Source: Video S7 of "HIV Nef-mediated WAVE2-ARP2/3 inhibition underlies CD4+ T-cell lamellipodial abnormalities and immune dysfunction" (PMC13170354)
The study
The authors infect activated primary human CD4+ T cells with HIV in culture, film live cells by time-lapse microscopy, and compare cell shape and movement across viruses, actin inhibitors and Nef-expressing mouse cells.

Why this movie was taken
It tests the role of the viral protein Nef. The first part, introduced by a title card, shows primary human CD4+ T cells given an HIV-1 reporter virus lacking Nef (ΔNef EGFP); the legend says this part is a comparison with wild-type virus. The virus carries EGFP, so green, where shown, marks infected cells. The second part is described as Nef-related evidence, by the text CD4+ T cells from spleens of CD4C/HIV Nef transgenic mice, which express Nef without other HIV proteins, plated on fibronectin. Grey images are transmitted light. Frames were taken 1 s apart and played at 25 per second; no clock or scale bar is visible in the two frames seen. Where the parts change is not known.

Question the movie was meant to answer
How do the shape, cell edge and movement of CD4+ T cells look when Nef is missing from the virus, and when Nef is the only HIV protein present?

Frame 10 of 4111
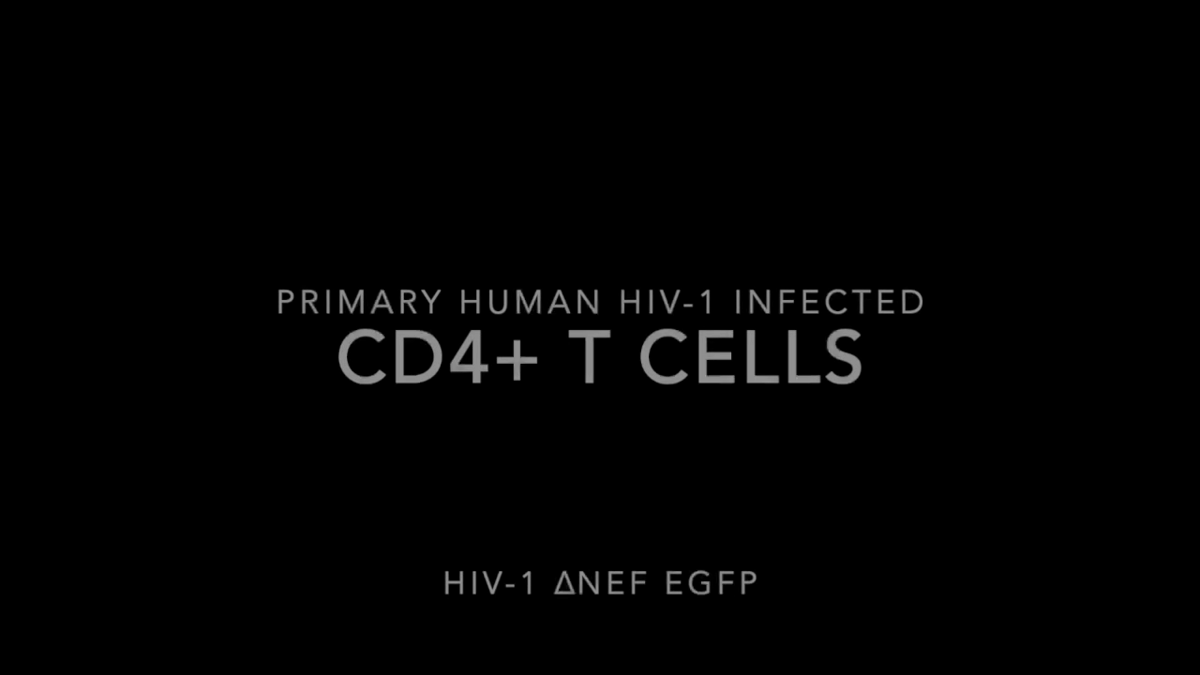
Activated CD4+ T cells normally crawl by polarising their actin cytoskeleton. At the front, Rac and the Arp2/3 complex drive branched actin into a thin, ruffling lamellipodium, while cofilin severs old filaments to recycle monomers. At the rear, myosin II contracts the cortex and pulls in the trailing uropod. These edges remodel within seconds to tens of seconds, so closely spaced frames should resolve single protrusions and retractions.

HIV-1 enters these cells through CD4 and a coreceptor, integrates, and makes Nef early from multiply spliced transcripts. Nef is myristoylated, associates with membranes and has no known enzymatic activity; it acts as an adaptor. In other work it engages PAK2 and slows T-cell migration by altering cofilin phosphorylation (PMC4594015), and it binds the Rac activator DOCK2–ELMO1, activating Rac while inhibiting chemotaxis (PMC314466). The experiment asks whether Nef is needed for altered shape and movement, using ΔNef virus, and whether it is enough, using mouse T cells that express Nef alone. EGFP would report viral gene expression, so cells without it could serve as neighbouring comparisons, though some may be infected but not yet expressing.

No cells are visible yet: the title card only identifies the coming cells as human CD4+ T cells infected with HIV-1 ΔNef EGFP, so their shape, polarity and motility cannot yet be judged.

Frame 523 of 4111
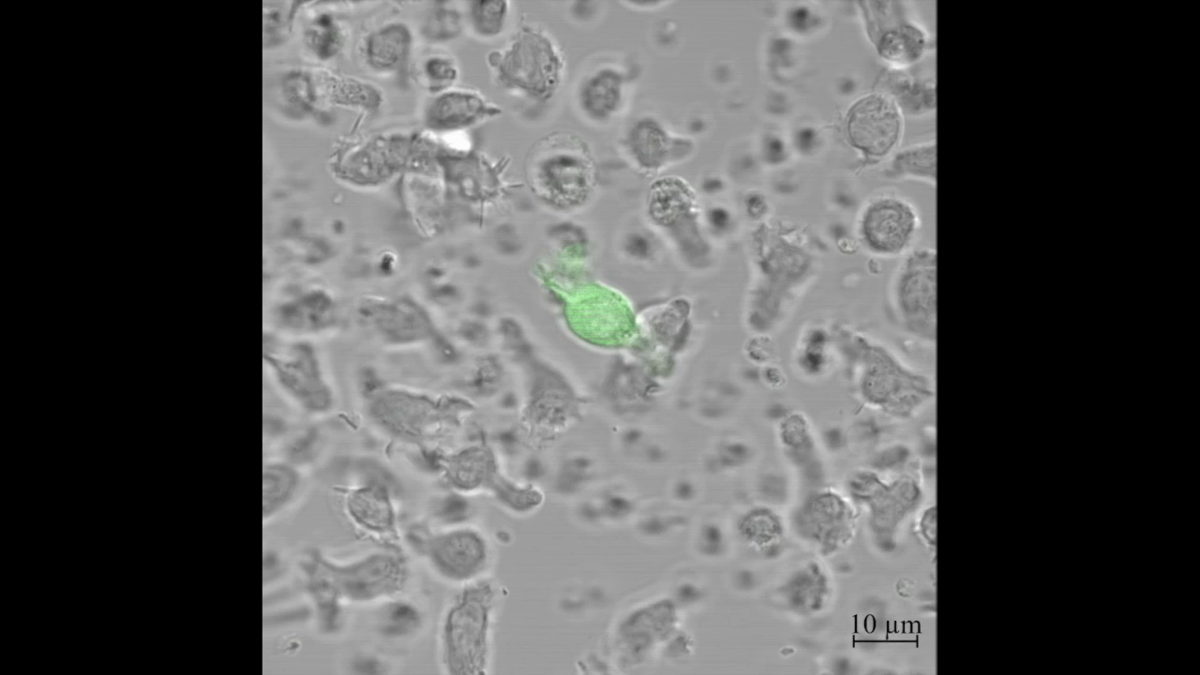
Without Nef, infected T cells polarise and crawl. In the first fields an EGFP-positive cell opens a broad, ragged margin ahead of a narrower body and drags a knob-like uropod that stays against a round neighbour. In its second field it advances roughly 35–40 µm past dying cells in about 60 frames, front first, taking the round neighbour along. This fits Arp2/3-driven protrusion with myosin II pulling in the rear, as expected if Nef's block on cofilin is absent, though neither is measured.

The front is not uniformly ruffled: smooth, rounded lobes sometimes replace it during the advance. They could be blebs pushed out by cortical pressure, so some loss of a clean lamellipodial edge may not need Nef.

In the crowded field, one brightly EGFP-positive cell is followed for more than 200 frames. It passes through spindle, compact and stretched forms, briefly leaves focus among neighbours and returns. Now its oval body, about 14 µm long, carries finger-like projections and a faint veil at one end and a thinner extension at the other. EGFP probably looks dim there because those sheets are thin.

EGFP-negative neighbours span a similar range, from elongated and spiky to round. Granular, probably dying cells also give a faint signal, so only the evenly filled cells should be counted as infected.

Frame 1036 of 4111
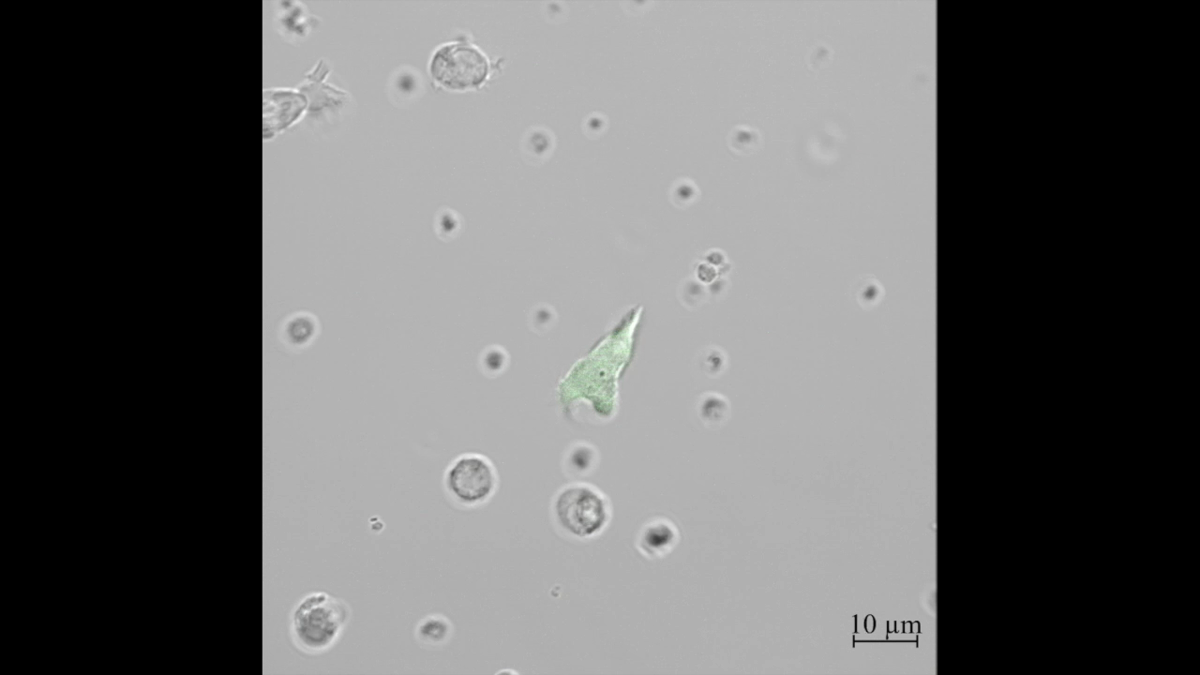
Infected T cells without Nef keep adopting polarised shapes, but no single form lasts. The cell of the crowded field stretches, spreads and forks, then slips among its neighbours until only a round EGFP-positive body a few micrometres across stays in focus. The same cell shrank to a similar spot earlier and came back, so this is more likely its end seen while the rest lies out of focus than a fragment or a dying cell.

In the next field an EGFP-positive cell lengthens from about 17 to about 30 µm and becomes two lobes joined by a waist, sometimes with a forked end. Arp2/3-driven protrusion at both ends, with slow detachment between them, would probably stretch it this way. Another infected cell carries a wide, lobed end and a long tail that stays beside a neighbour.

The cell now in view changes from ruffled and crescent-like to a wedge about 19 µm long, with a broad, ragged end opposite a sharp taper. The taper resembles a tail, but the cell has not yet moved clearly with either end in front, so shape alone does not tell front from rear.

EGFP is much fainter here, perhaps from weaker viral expression, earlier infection or display settings. Nearby EGFP-negative cells are mostly round, so the medium alone does not impose elongation. No wild-type infected cell is identified for comparison.

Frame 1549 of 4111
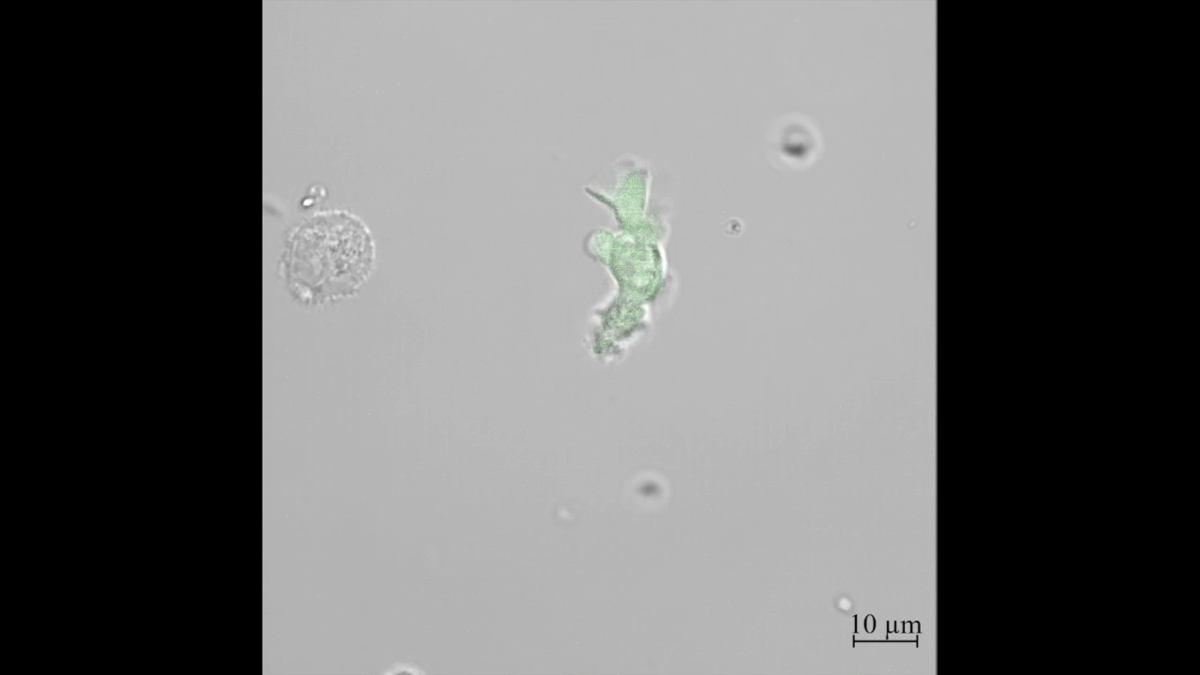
Without Nef, an infected cell crawls persistently while its front keeps changing form. The taper does not remain a tail: spikes and then broad, ragged ruffles open on that side as the cell moves that way. Later it turns, a short pointed tip forms on the leading side, and this widens into a ragged front with the narrow rear behind. Over about 100 frames it advances some 35 µm relative to round neighbours.

In the later, sparser fields an EGFP-positive cell, perhaps the same one recentred, covers roughly 40–60 µm in each of two stretches of about 100 frames, always trailing a knobbly, granular uropod. Such steps would be unusually fast at 1 s per frame, so speed should not be read from these frame numbers.

Its front alternates between a frilled fan, stiff spikes, a brief pointed cone and groups of smooth, rounded lobes that appear and vanish within tens of frames. Arp2/3-driven actin probably makes the fans and bundled actin the spikes, while the lobes look like blebs driven by myosin II pressure. Blebbing at the front of a cell that stays polarised therefore occurs without Nef, whereas no long, thin horn persists.

Now about 30 µm long, the cell carries a forward tongue, a spike, side lobes and waists. EGFP-negative neighbours also crawl and bear spikes and frills.

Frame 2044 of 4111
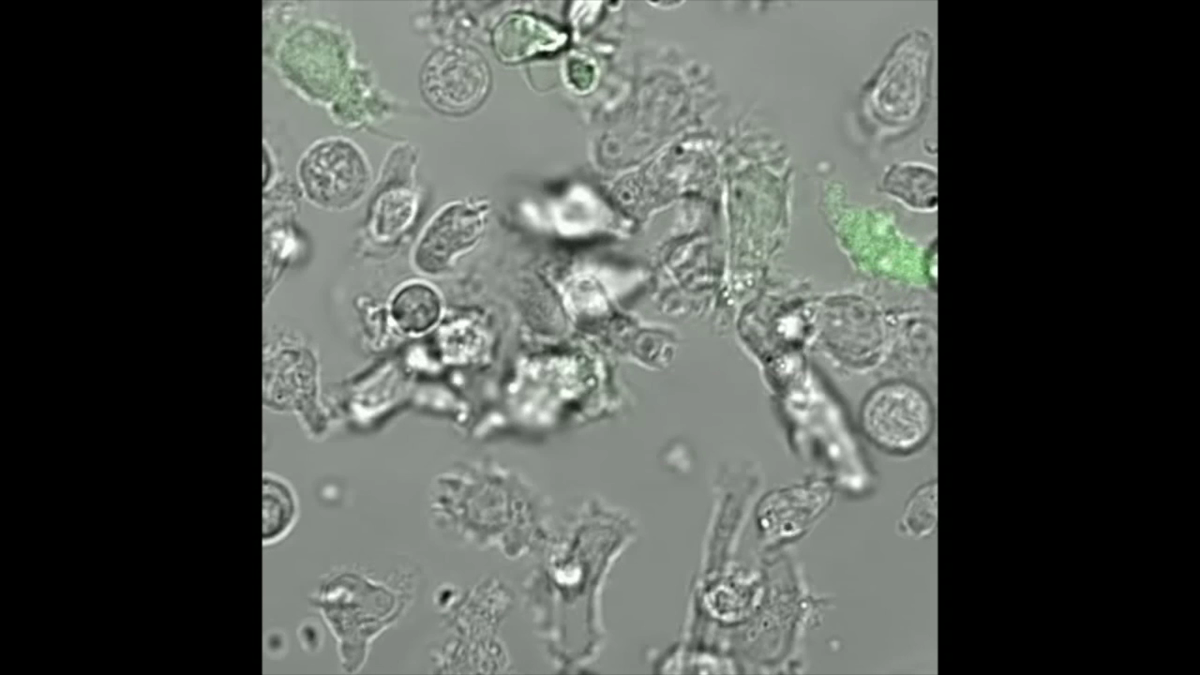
Infected T cells go on crawling, first alone and then through crowds of well-spread EGFP-negative cells, so neither ruffling nor travel requires infection or is stopped by it. The long EGFP-positive cell finishes its run with frills and rounded lobes in front and its knobbly uropod behind. A compact, several-lobed infected cell in another sparse field then moves some 20 µm past round neighbours.

In the crowded field, an EGFP-positive cell opens a wide, frilled end, draws the rest of itself into a teardrop with a thin tail, and advances wide end first by several body lengths, squeezing past and beneath neighbours. Integrin adhesion probably lets Arp2/3-driven actin push out the flat front, while myosin II detaches and pulls in the narrow end. In the next field a brightly EGFP-positive cell spreads and tapers in turn, while weaker ones are broad sheets or long and straight-sided.

EGFP-negative neighbours have similar frilled margins, some nearly all the way round. These many flat uninfected cells support the earlier suspicion that poor adhesion, not lack of infection, kept neighbours round.

EGFP argues against these being the Nef-transgenic mouse cells but cannot by itself distinguish ΔNef from wild-type virus. A Nef effect cannot be separated from differences in donor, substrate or crowding.

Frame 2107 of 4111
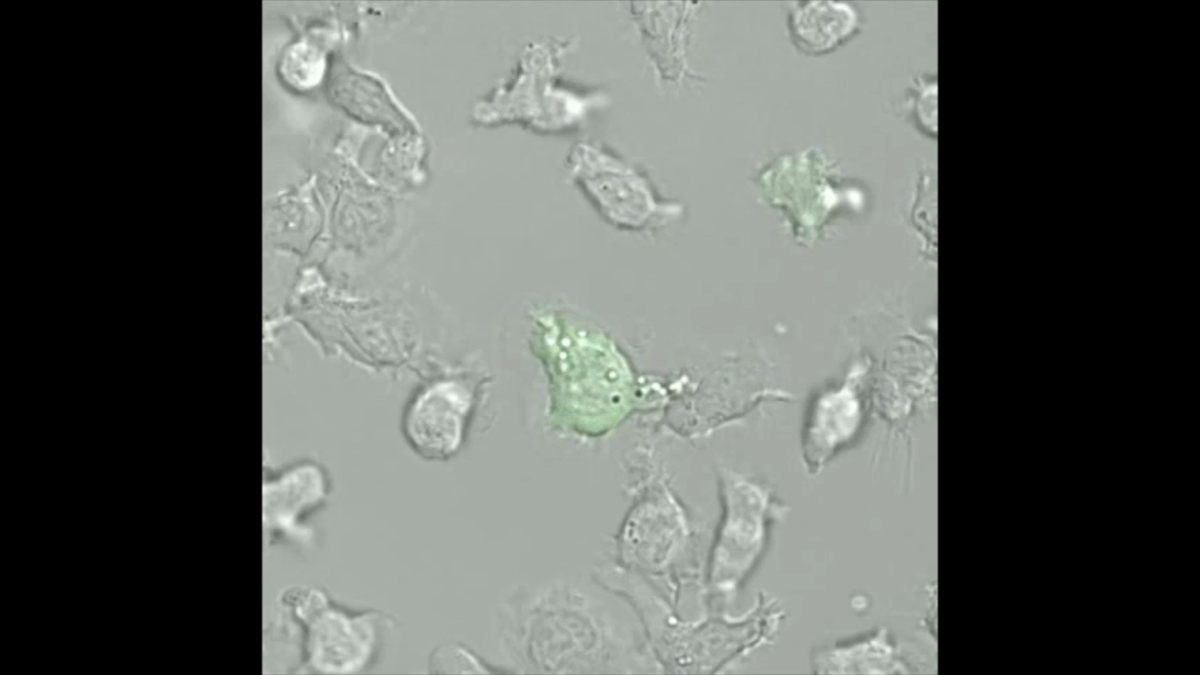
The infected cells diverge sharply within one field: one remodels and crawls while another stays round and in place. The weakly EGFP-positive cell goes from an elongated body to a flat, round sheet, then to a three-armed form and to two lobes joined by a neck. It ends with a broad front and a tapered rear, having passed about six neighbour-diameters beyond stationary round cells. Repeated arm extension and loss suggests competing actin-driven fronts, with myosin II probably withdrawing the losers until one wins. The brightest infected cell barely changes; its thickness may raise its EGFP signal, but early death or detachment is possible.

EGFP-negative cells also split into round, immobile ones and others that reshape and travel, so substrate alone does not explain roundness. Such large steps between sampled frames seem too fast for T cells at 1 s intervals.

The current field is different. One infected cell is broad and vacuolated with a beaded end next to a neighbour, while another has spiky margins. Their Nef status is not marked in the field.

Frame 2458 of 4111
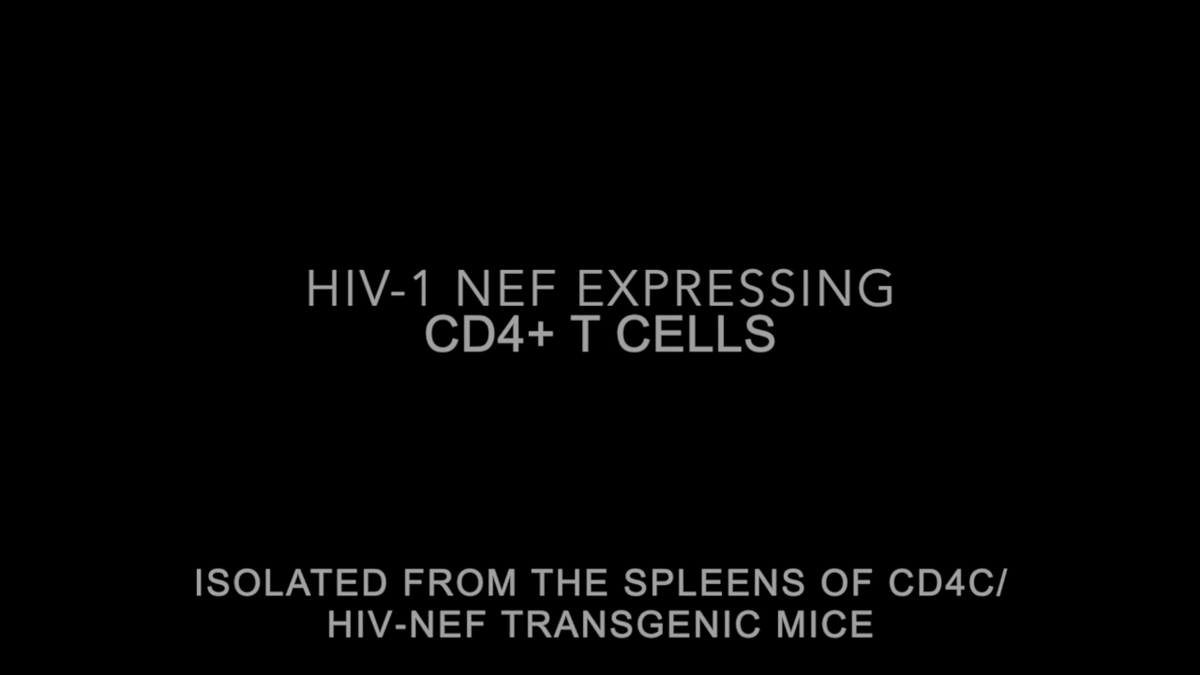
Infected T cells, presumably still lacking Nef, keep reshaping and crawling to the end of the human section. The broad, vacuolated EGFP-positive cell moves away from the neighbour at its beaded end and carries the beads behind it, so they belong to its trailing rear rather than to a lasting contact. Its front then meets other spread EGFP-negative cells, and its body becomes compact and thicker among them. Myosin II contraction or partial detachment would explain that rounding.

In a darker, more crowded field an infected cell changes from three-armed to spindle-shaped, flattens into a frilled sheet, narrows again and crosses several of its own lengths between mostly round neighbours. A broad, ragged end repeatedly reopens in the direction of travel while a waist and tail follow, as expected of Arp2/3-driven protrusion with rear contraction. That much travel again argues against strict 1 s sampling.

The title now introduces Nef-transgenic mouse spleen cells, and no wild-type section has been seen, so doubt about Nef status should shift toward ΔNef throughout.

In other work, CD4C/Nef mice express Nef in CD4+ T cells and in dendritic and other myeloid cells (PMC8354241), so no infection or EGFP is needed. No mouse cells are visible yet, and species and substrate will also differ.

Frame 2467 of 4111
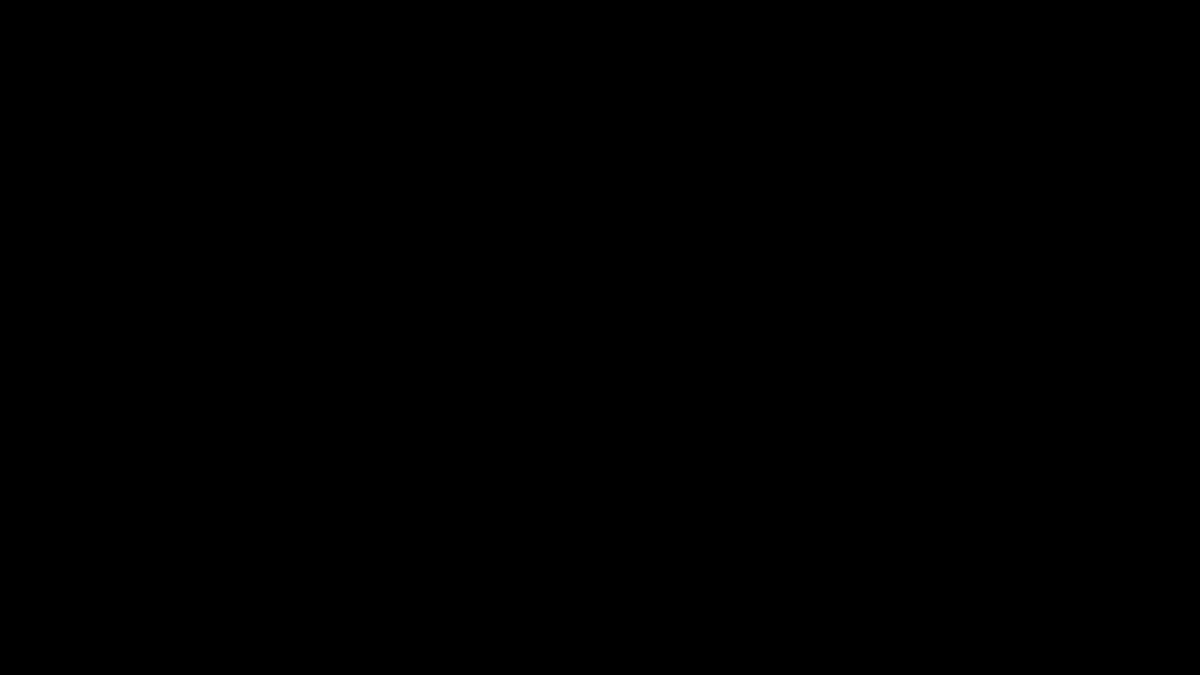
No cells are in view in this interval: the title has given way to a blank transition, so the Nef-transgenic mouse T cells have yet to show any shape or movement, and the darkness says nothing about Nef or about loss of fluorescence.

What the coming cells can test is whether Nef alone is enough to alter the cell edge. If Nef engages PAK2 and inactivates cofilin in mouse cells as reported for human ones, filament turnover should slow, and ruffles might become sparse or persist abnormally while crawling falters. Smooth, round cells would be weaker evidence, because resting spleen T cells are small and round anyway and attach to fibronectin well only when their integrins are activated. A non-transgenic mouse cell on the same substrate would be the fair comparison; the human ΔNef cells differ in species, activation and infection.

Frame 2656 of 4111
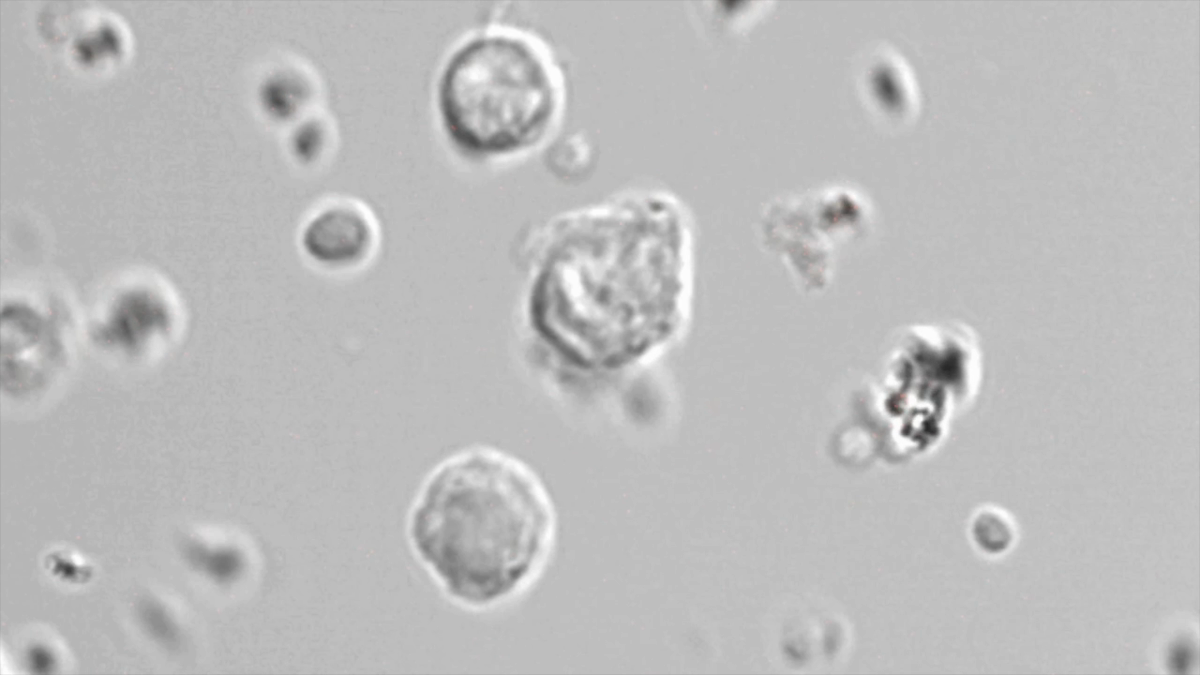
The presumed Nef-transgenic mouse cells still ruffle and change place, so if they express Nef, it does not abolish protrusion. The largest cell starts with veils around much of its margin, then travels nearly a body length with folded sheets and a clear lobe mostly on its advancing side, before becoming more compact. Rac- and Arp2/3-driven actin probably builds these veils, and Nef's reported DOCK2–ELMO1 binding could exaggerate them.

A second cell extends a triangular veil toward it, loses that veil as the two meet, then moves past and rounds up. Contact may have halted protrusion, though spontaneous retraction is possible. A third remains mostly compact, its outline shifting between angular and round apart from one brief lobe. The first two move in opposite directions while a granular body elsewhere stays exactly in place, arguing against simple bulk flow, although a dark clump also drifts about half as far as the large cell is wide.

This weakens the expectation of sparse ruffles and faltering movement. The cells seem broader and less tapered than many human ΔNef cells, but without a non-transgenic control that cannot be attributed to Nef. The ruffled cell's size also leaves a myeloid identity possible.

